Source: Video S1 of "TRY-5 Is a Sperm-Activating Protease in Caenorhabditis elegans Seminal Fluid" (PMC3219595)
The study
The authors study how C. elegans sperm change from immature spermatids into mature sperm (sperm activation), and test what the predicted secreted serine protease TRY-5 does in this process in males and hermaphrodites.

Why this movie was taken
It is part of testing how sperm from try-5 mutants respond to a treatment that bypasses the normal signals. Spermatids of the deletion mutant try-5(tm3813) were dissected from adult virgin males into sperm medium on a slide, in a sealed coverslip chamber, and 200 µg/ml Pronase (a protease preparation) was wicked through. Single panel, differential interference contrast (DIC), grey, with no fluorescent marker; no untreated or wild-type cells are shown. One image per minute for 30 min; the printed clock (min:s) runs from 00:00 to 30:01. By the methods, imaging starts immediately upon adding Pronase. No scale bar in the frames. The authors scored cells by their shape.

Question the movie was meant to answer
Do try-5 mutant spermatids change in shape or position during Pronase treatment, and if so how, when and in how many cells?

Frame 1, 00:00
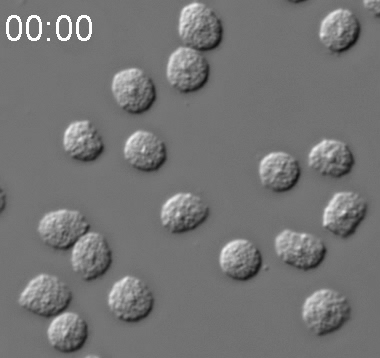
These are spermatids, haploid cells that have finished meiosis and shed ribosomes, actin and tubulin into a residual body, so activation must rely on components already on board. In other work, spermatids hold a compact central nucleus, mitochondria, membranous organelles (MOs) near the surface, and unpolymerised major sperm protein (MSP). Activation makes the MOs fuse with the plasma membrane and MSP assemble into filaments, which push out a pseudopod for crawling while the organelles stay in the cell body. Extracellular signals normally trigger this. Pronase bypasses them, probably by cleaving surface proteins. The test is whether cells lacking TRY-5 still have working machinery downstream: if TRY-5 acts only as an outside signal, they should respond.

At time zero the cells look unactivated. About 18 lie wholly in view, mostly singly, and none shows a clear division into a granular body and a smooth pseudopod. Granules, probably mitochondria and MOs, reach the margin all round, and some cells have a small central spot that is probably the nucleus. Many are round, but several are oval, angular or indented, and one tapers to a blunt point. These irregular outlines could reflect handling, adhesion to the glass or the earliest response, so they are the baseline for judging later change.

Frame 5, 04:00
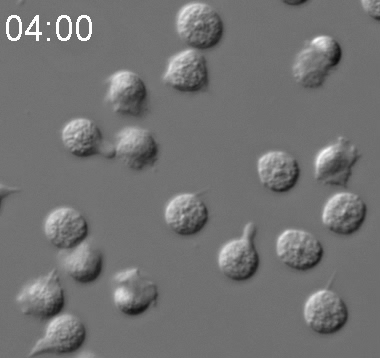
The try-5 mutant spermatids have begun to activate, so without TRY-5 they still have machinery that can reshape them. For the first two minutes no cell sends out a clear process, apart from tiny stubs on the upper-right cell that were there from the start, while oval and angular cells, including the tapered one, relax toward round. Their starting outlines were therefore probably not early pseudopods. This lag may cover Pronase arrival, surface cleavage and internal signalling.

By 03:01 a few cells put out thin spikes, one cell at the upper left is fringed with short projections, and one in the left-hand group has its coarse granules drawn to one side. One minute later about 13 of 18 carry extensions, including needles, a blunt finger, a knob and ragged fringes, while about five remain plain. Spikes are a known intermediate in sperm activation (PMC2383881), probably driven here by MSP assembly, since these cells lack actin. The upper-right cell, which bore a faint spike at 03:01, now has two lobes, a compact dome and a flatter, rough-edged region on the spike side, probably body and forming pseudopod. Neighbours in the same bath differ in stage, so each cell probably crosses its own threshold. DIC does not show whether MOs have fused.

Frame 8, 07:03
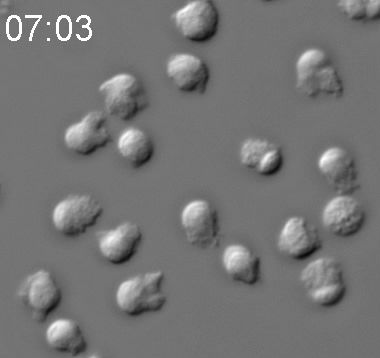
Pronase has now driven nearly the whole group into activation, so the try-5 mutant cells can polarise without TRY-5. About 15 or more of 18 show an asymmetric body with a ragged side, and only one, at the right, is still plainly round and granular. In other work, spe-8 group mutants stall at the spiky stage in Pronase (PMC2383881); these cells pass it, so that signalling route probably works in them.

Early spikes are a poor guide to where the pseudopod forms. The blunt finger and the tapering tail disappear within a minute, and those cells and two others grow ragged fronts on other sides. In about as many cells, including the upper-right one and the needle-bearing one at the lower right, the front forms on the spike side. MSP filaments probably assemble and break down at several places before one side wins. The visible step can be quick: the central cell is round and granular at 06:01, with only a faint, out-of-focus process at one side, and is two-lobed by 07:03, its front on that same side.

The likely body is a smooth, compact dome and the pseudopod is rough. Fronts keep changing shape, including one that forks, suggesting ongoing MSP turnover. Three cells shift about a third to half a diameter toward their rough side within single minutes, an early hint of crawling, though compaction or rolling of the body could contribute.

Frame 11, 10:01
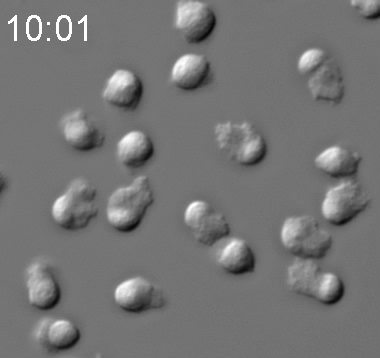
The activated try-5 cells are maturing, as a compact body separates from a broad, thin, rough pseudopod. About 13 of 18 now show both parts, most clearly near the upper right edge. The last plainly round cell, at the right, has grown a ragged front by 10:01, so even the slowest cell here responded without TRY-5. The remaining five look domed, but several had ragged sides a minute or two earlier, when the focus was at a different level, so their pseudopods probably lie beneath the body or out of focus rather than having been lost.

Fronts still compete. The forked front collapses by 08:01 and becomes a single narrow flap, and the cell near the lower right swings its pseudopod round to one side. MSP filaments are probably still turning over and consolidating.

One left-hand cell moves about two-thirds of a cell diameter over three minutes, broadly toward its front, while a round neighbour stays put. The central cell moves nearly half a diameter toward its own front by about 08:01, in a different direction, and then stops. This suggests crawling rather than bulk flow, although the left-hand cell's front wavers and most cells show no such net travel.

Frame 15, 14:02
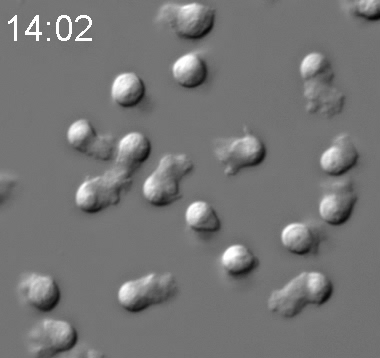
The try-5 sperm now use their pseudopods to crawl, which strengthens the case that motility machinery downstream of activation works without TRY-5. One left-hand cell moves nearly a full cell diameter between 10:01 and 12:03, its broad pseudopod leading and its compact body following, and then stays in place. Its left neighbour barely moves until 13:02, then advances about two-thirds of a diameter toward its front within a minute. Other bodies stay nearly in place, so flow is unlikely. In other nematode sperm, MSP assembles at the leading edge and disassembles near the body, which pulls the body forward; that probably happens here.

Most cells reshape pseudopods without net travel, perhaps because they adhere poorly to the glass. The central cell's front narrows, forks into two arms by 13:02, then becomes an irregular fan.

Several domed cells from 10:01 show pseudopods later, so they were not inactive. Two look domed again by 14:02, their pseudopods retracted or hidden beneath the body.

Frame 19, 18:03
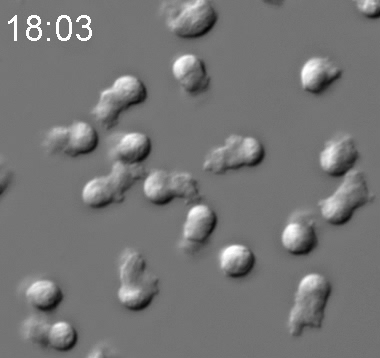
The try-5 sperm keep remodelling their pseudopods but gain almost no ground, so the machinery stays active, probably with too little traction to carry the body. Bodies in the left-hand group, including the earlier crawlers, stay within a fraction of a cell diameter of their starting places.

Polarity is not locked. The leftmost cell of that group loses its lower-right pseudopod, is nearly round at 16:01, and by 17:01 has a new front on the opposite side. This is probably MSP disassembly at one site and assembly at another, though the cell could also have rolled. Two lower cells swing their fronts by roughly a quarter turn, and the upper-right cell shrinks from a broad fan to a stub in one minute.

Both upper cells that looked domed at 14:02 show pseudopods by 15:01, so doming is a passing state. One lower central cell remains mostly domed. In the animal, guidance cues and tissue surfaces may steady the front; on glass, fronts probably grip poorly. Without wild-type cells, this wandering cannot be attributed to losing TRY-5.

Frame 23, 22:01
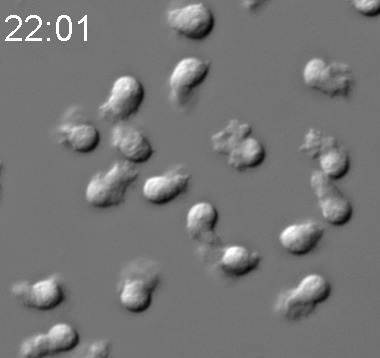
The try-5 sperm hold a steady activated state while individual pseudopods keep being rebuilt. Nearly all of the 18 cells show a pseudopod by 22:01, including the lower central cell that was still mostly domed, which now has a ragged stub. Activation therefore looks close to complete without TRY-5, and no cell reverts lastingly or visibly bursts.

The cell just above it extends a pseudopod at 19:01, is almost round by 21:01 and has regrown one by 22:01, so a front can be lost and rebuilt within about a minute each way. The upper-right cell expands its stub into a fan by 19:01, then swings it down and back. The central cell draws its front into a narrow arm, then spreads it as a lobed fan. MSP assembly and disassembly probably continue in both.

Bodies barely move while fronts sweep around them. Beside similarly sharp bodies some fronts are sharp and others blurred, so the fronts lie at different heights. Some are therefore probably off the glass, waving freely instead of pulling, though which ones touch it cannot be told from focus alone.

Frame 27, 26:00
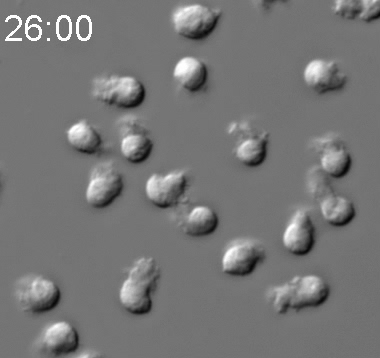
The try-5 sperm stay activated and keep redirecting their pseudopods, but their bodies hold almost fixed positions, probably because the body sticks to the glass while the front does not. The cell just above the lower central one shows this best: its front sweeps progressively from below the body, through the lower left, to the left side by 25:01, and lies blurred at the left or upper left at 26:00. That steady swing could come from MSP assembling at one flank and disassembling at the other, or from the whole cell pivoting.

Other changes are abrupt. The leftmost cell of the left-hand group points its front left at 23:01 and right at 24:01, then draws in to a compact shape by 25:01. At 24:01 its front meets that of the cell above, and the two separate again without lasting adhesion.

A few cells look nearly round at 26:00, but similar ones regrew fronts within a minute, including the lower-left cell, so this is probably continued cycling rather than loss of activation.

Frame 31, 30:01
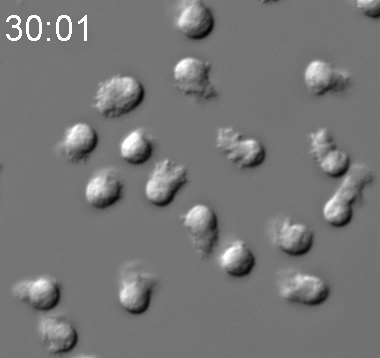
By the end, the try-5 sperm remain activated and dynamic: about 14 of 18 show a clear pseudopod at 30:01, and bodies stay almost in place while fronts are rebuilt. The cells that looked nearly round at 26:00 support cycling rather than loss of activation. The upper central one pushes out a knob by 27:01 and spreads a ragged fan by 30:01, while the leftmost cell of the left-hand group extends right, then forms a front on its lower left by 29:01.

At the right, the upper cell of a pair has a front at 28:01, is smooth and round at 29:01 and has a long, rough pseudopod a minute later on much the same side, either through rapid MSP disassembly and assembly or because the front was briefly hidden by the body. Its lower neighbour swings its front from upper left to upper right. One cell below the centre stays nearly round from 27:01, regaining only a stub.

Mutant spermatids can therefore respond to Pronase, consistent with TRY-5 acting upstream, outside the cell. In other work, Pronase needs the SPE-8 group for full activation, whereas TRY-5 acts independently of that group (PMC4105102). The response therefore tests the SPE-8 route and the shared machinery, not the branch TRY-5 normally uses. Without untreated or wild-type controls, the movie cannot show that Pronase is required or that the response is normal in rate or efficiency.

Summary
C. elegans spermatids can change shape using components already on board. In other work, activation fuses membranous organelles with the plasma membrane and assembles MSP filaments that form a pseudopod; this movie shows only shape and movement. At 00:00, about 18 try-5 spermatids are granular, without a body-pseudopod division. After a lag of two to three minutes in Pronase, spikes appear at 03:01, and about 13 cells bear extensions at 04:00. By 07:03, 15 or more are asymmetric, with one plainly round cell left, which grows a ragged front by 10:01. Compact bodies then separate from rough, thin pseudopods. Four cells each shift by most of a cell diameter or more toward their fronts, probably by crawling: the upper-right cell at 03:01-05:00, the central cell at 06:01-08:01 and two left-hand cells, one until 12:03 and the other mainly at 13:02-14:02. From then until 30:01, bodies stay almost in place while fronts extend, shrink, fork and change side, probably through continued MSP turnover with poor grip on the glass. About 14 show a clear pseudopod at the end.

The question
Yes: try-5 mutant spermatids change shape, and all of the roughly 18 cells form a pseudopod at some point. Change starts around 03:01, is widespread by 07:03 and persists to 30:01; compare 00:00, 07:03 and 22:01. Position changes in a minority: four cells clearly travel, in bursts of one to a few minutes and in different directions, and most others shift by less than half a diameter. The movie clearly answers whether, how and when shape changes, and partly answers the question of movement. It supports working machinery downstream without TRY-5. In other work, Pronase needs the SPE-8 group for full activation, and spe-8 group mutants stall at the spiky stage in it, while TRY-5 acts independently of that group (PMC4105102, PMC2383881). The response therefore tests the SPE-8 route and shared machinery, not the TRY-5 branch. With no untreated or wild-type cells, it cannot show that Pronase caused the change, that the response is normal, or what TRY-5 does in the animal.

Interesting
1. Fronts relocate repeatedly, and early spikes are a poor guide to their site: about as many cells form the first front on the spike side as elsewhere. Polarity may need external cues to become fixed. The relocation is well supported, though rolling or pivoting could explain some swings; the spike comparison rests on about nine cells. Track a body landmark or labelled organelles at seconds per frame, comparing wild type and different activators.

2. Clear travel ends by about 14 minutes although fronts stay active, and two of the four travelling cells move just as their front first forms. Adhesion may fade, the surface may change, or continued protease may strip adhesion proteins. The pattern is fairly clear, but rests on four cells, and body compaction or rolling may add to the early shifts. Wash out Pronase, vary the coating and image contact with the glass.

3. Cell bodies become smoother and narrower: several measure roughly a fifth less across at 14:02 than at 00:00. Cytoplasm may move into the pseudopod as organelles pack together, or volume may fall. Confidence is moderate for the change, low for its cause, since focus and flattening matter. Measure volume in three dimensions with membrane and mitochondrial dyes, and time organelle fusion with FM1-43.

